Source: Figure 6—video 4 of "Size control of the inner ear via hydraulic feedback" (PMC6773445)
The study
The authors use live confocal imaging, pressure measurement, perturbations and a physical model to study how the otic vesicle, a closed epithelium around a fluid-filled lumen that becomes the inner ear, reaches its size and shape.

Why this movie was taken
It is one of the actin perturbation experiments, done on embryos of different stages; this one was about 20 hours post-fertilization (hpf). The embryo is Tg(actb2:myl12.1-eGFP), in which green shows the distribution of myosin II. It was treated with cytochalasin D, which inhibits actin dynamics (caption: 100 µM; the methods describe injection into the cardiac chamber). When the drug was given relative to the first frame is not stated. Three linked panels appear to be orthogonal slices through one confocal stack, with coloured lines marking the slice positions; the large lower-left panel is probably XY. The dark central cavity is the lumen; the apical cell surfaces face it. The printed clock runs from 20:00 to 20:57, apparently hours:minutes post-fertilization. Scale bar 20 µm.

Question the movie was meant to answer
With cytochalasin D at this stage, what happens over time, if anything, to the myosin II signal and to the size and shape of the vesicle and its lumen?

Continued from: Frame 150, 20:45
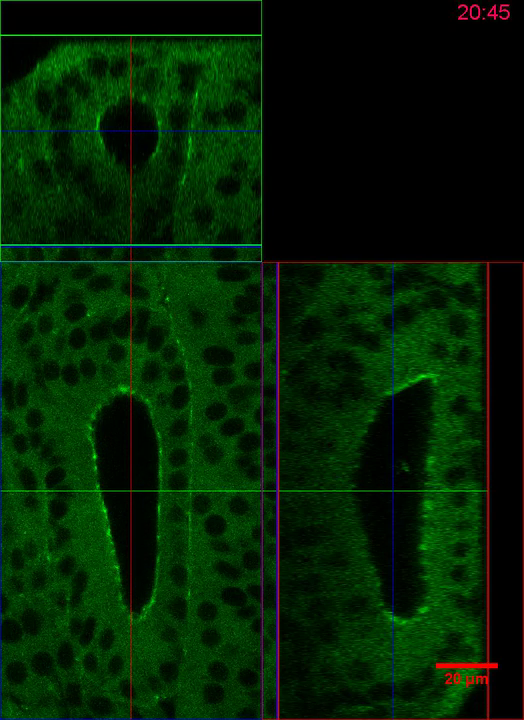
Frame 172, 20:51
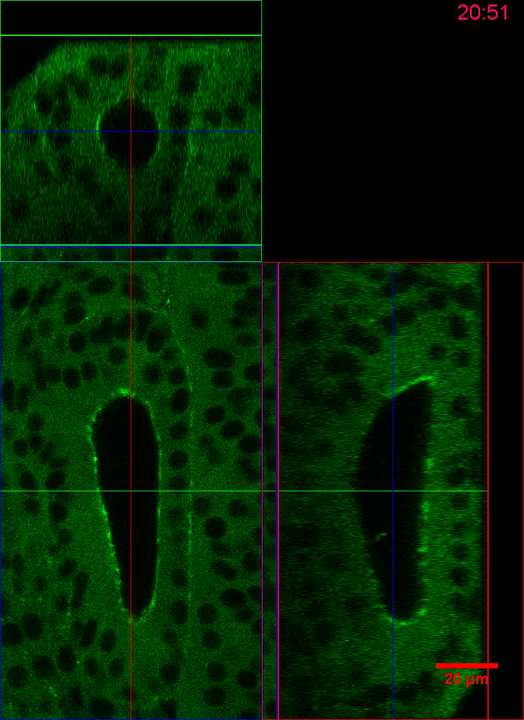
The otic vesicle still balances lumen pressure against wall tension: its cavity remains about 73–74 µm long and 19–20 µm wide, with no collapse or swelling attributable to cytochalasin D. Apical myosin II persists, including one short, bright stretch away from the hindbrain that stayed in place through three time points, probably a lasting actomyosin-rich junction.

Basal myosin facing the hindbrain dimmed in cross-section, leaving a faint edge, while the main slice keeps a thin beaded line. The boundary therefore persists, but my earlier "stable" reading does not extend to its myosin level; slightly different cells are also being cut.

Beyond the broad pole, a narrow myosin-free cleft became clearer beside the bright focus on the hindbrain boundary. Tissues may be separating slightly there, though drift could expose an existing extracellular space. In the lumen, a bright pair of specks at 20:48 gave way to a small fragment roughly 25 µm away, fitting free drift or a different particle.

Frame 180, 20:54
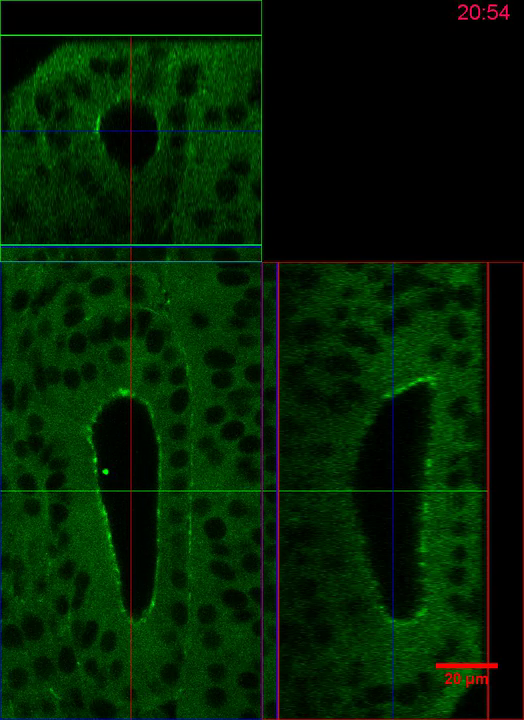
The otic wall still contains its lumen: the cavity remains about 73 µm long and 19–20 µm wide, about a fifth deeper than wide in cross-section, with no sign that cytochalasin D is letting it swell or collapse. The bright apical myosin II stretch away from the hindbrain persists in cross-section, strengthening its reading as a lasting actomyosin-rich junction.

At the broad pole, the apical strip in side view has gone from nearly smooth to beaded. It did the reverse between 20:33 and 20:36, so this probably reflects which junctions are cut rather than progressive fragmentation.

Beyond that pole, the cleft beside the hindbrain now looks like small separate pockets flanked by myosin foci, while a thin curved myosin line leads toward it. It has not widened, so my suggestion of tissues separating is weaker; a pre-existing extracellular space fits better.

A compact, bright speck sits in the lumen a few micrometres from the wall, and the earlier fragment is gone from view; drift or a different particle could explain this.

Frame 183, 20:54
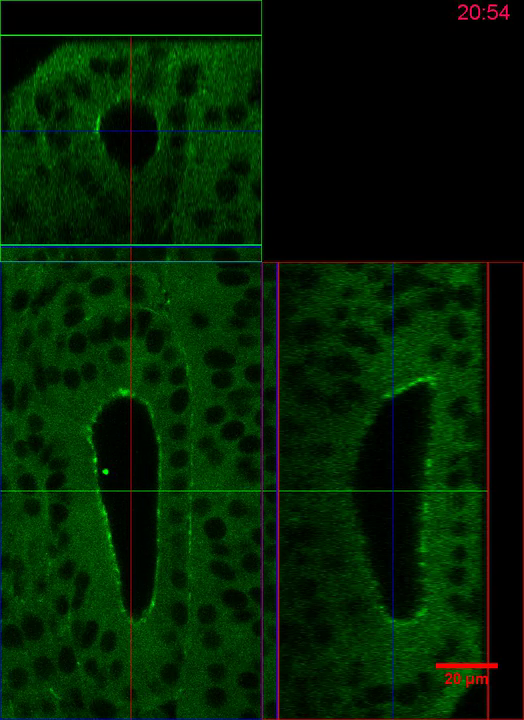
The vesicle shows no new biology here: the clock still reads 20:54, and every nucleus, apical myosin II bead and basal streak is unchanged. Even the free luminal speck has not moved, so this is the same recorded stack repeated, not further evidence that the wall resists cytochalasin D or that the speck is attached.

The state at 20:54 therefore stands, with the lumen about 73 µm long and 19–20 µm wide. Calling each step unchanged hides a slow change in shape: at matched positions along its length, the lumen has narrowed by about 8% since 20:03–20:12, mostly before 20:42, while its depth has held or risen slightly. Cross-section shows the same trend, and lengthwise drift does not explain it. Whether the drug caused it is not established, but there is no sign of the swelling expected if a weakened wall yielded to lumen pressure.

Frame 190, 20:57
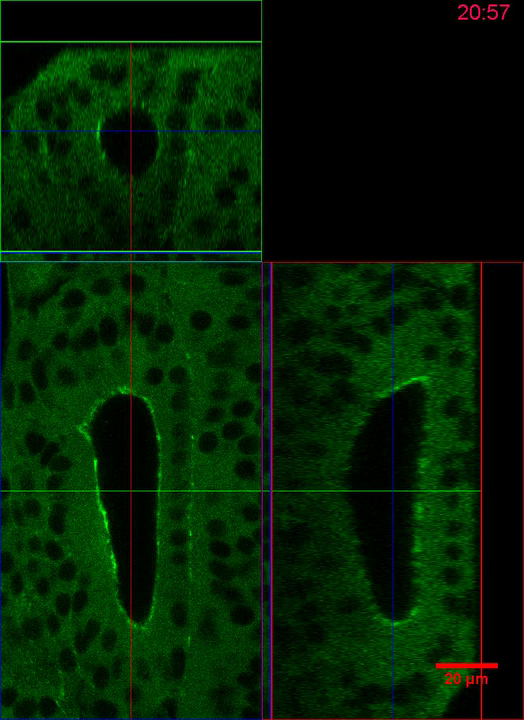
The otic wall ends the recording still containing its lumen, about 73 µm long and 20 µm wide in this cut. Its cells keep apical myosin II, which now lies along the wall away from the hindbrain as a brighter, more continuous line, with a short hooked spur entering the epithelium at the broad pole's shoulder. The spur could be a contracting junction or a narrowed cell apex. However, the main slice now cuts about 2 µm nearer the embryo's surface, so it may graze apical junctions more obliquely. That shift also explains the missing luminal speck and extracellular pockets.

Over 57 minutes the vesicle neither swelled nor collapsed, but it changed: the lumen went from nearly round in cross-section to about 18 by 21–22 µm, the hindbrain-facing wall thickened by about a micrometre, basal myosin thinned to broken dots, and nuclei became rounder. These fit a tissue losing cortical tension while apical junctions and modest lumen pressure keep the cavity open. An untreated lumen of this age widens over an hour, so a lack of growth may itself be part of the response. One embryo with unknown dosing time cannot prove the cause.

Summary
The otic vesicle is an epithelium closed around a fluid-filled lumen, which is known to be pressurised (PMC10903447), while actomyosin helps the wall resist stretching. At 20:00, myosin II lined the apical surfaces in a beaded band and marked the basal boundary with the hindbrain. Until about 20:18, cells were still in mitosis: a rounded cell at the broad pole formed a furrow-like apical line at 20:09 and was followed by two nuclei at 20:18, and two pale cells at the hindbrain-facing wall showed brief myosin lines at 20:12 and 20:15. No clear lateral line of this kind was seen later. Rounded profiles bulged into the lumen at 20:39 and were gone by 20:42.

Slower changes ran beneath these events. From 20:06 to 20:30 the basal line faded and nuclei in the vesicle, hindbrain and surrounding tissue became rounder. Between about 20:12 and 20:42 the lumen narrowed between hindbrain and outer side, then levelled off. Its cross-section went from nearly round (about 19–20 µm) to about 18 by 21–22 µm, its length stayed near 73 µm, and the hindbrain-facing wall thickened from about 10.5 to 11.7 µm.

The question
Partly answered. The vesicle neither swelled nor collapsed (20:00, 20:33, 20:57), but it changed shape: at matched positions along its length the lumen lost about 8% of its width, seen in two views, while depth held or rose slightly, so volume probably changed little. An untreated vesicle in another movie widened by over a quarter in a similar time, so growth seems to have stopped, although that is a different embryo whose cavities had only just merged.

Apical myosin persisted without lasting clumps; its roughly 20–25% dimming matched the cytoplasm's and may be bleaching. Basal myosin fell further: its excess over neighbouring cytoplasm dropped by about 60% (20:06 against 20:54). The cut still matters, as the basal streak at 20:42 in cross-section shows. Drug action is the likeliest common cause, but without dosing time, replicates or a matched vehicle control it is not proven.

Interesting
1. Nuclei rounded up across several tissues within half an hour; outside the hindbrain, median length-to-width ratio fell from about 1.65 to 1.35, and individual hindbrain nuclei became plumper. Untreated hindbrain nuclei remained elongated at this stage, as other work also reports (PMC12063663). Cells may be losing the cortical tension that keeps them slender. Confidence is high in the rounding, because the slice stayed within about 2 µm of the same depth relative to the lumen until 20:54, and moderate in its cause. Test: segment nuclei and membranes in 3D in treated and vehicle-injected embryos.

2. Apical myosin outlasted basal myosin. Apical junctional actin may turn over more slowly, or the drug may reach the basal side first from the circulation. The authors' caption for a treated 25 hpf vesicle reports a large apical loss, so stage or dose may matter. Confidence is moderate in the difference, low in its cause. Test: image actin and myosin with a membrane reference at several doses, measure actin turnover by photobleaching, and compare drug injected into the lumen.

3. Furrow-like myosin lines appeared only in the first 20 minutes. Cytokinesis needs actomyosin, so the drug may have blocked later divisions, or few cells entered mitosis in view. Low confidence, few events. Test: label chromosomes and membranes and compare division completion with controls.

4. Specks repeatedly appeared in the lumen and bulges at one shoulder vanished within three minutes. Blebbing cells may shed fragments; otolith precursor particles are also present at this stage (PMC3555896). Confidence is high that particles exist, low on their origin. Test: faster imaging with membrane, cell-death and otolith-precursor markers, with untreated controls.

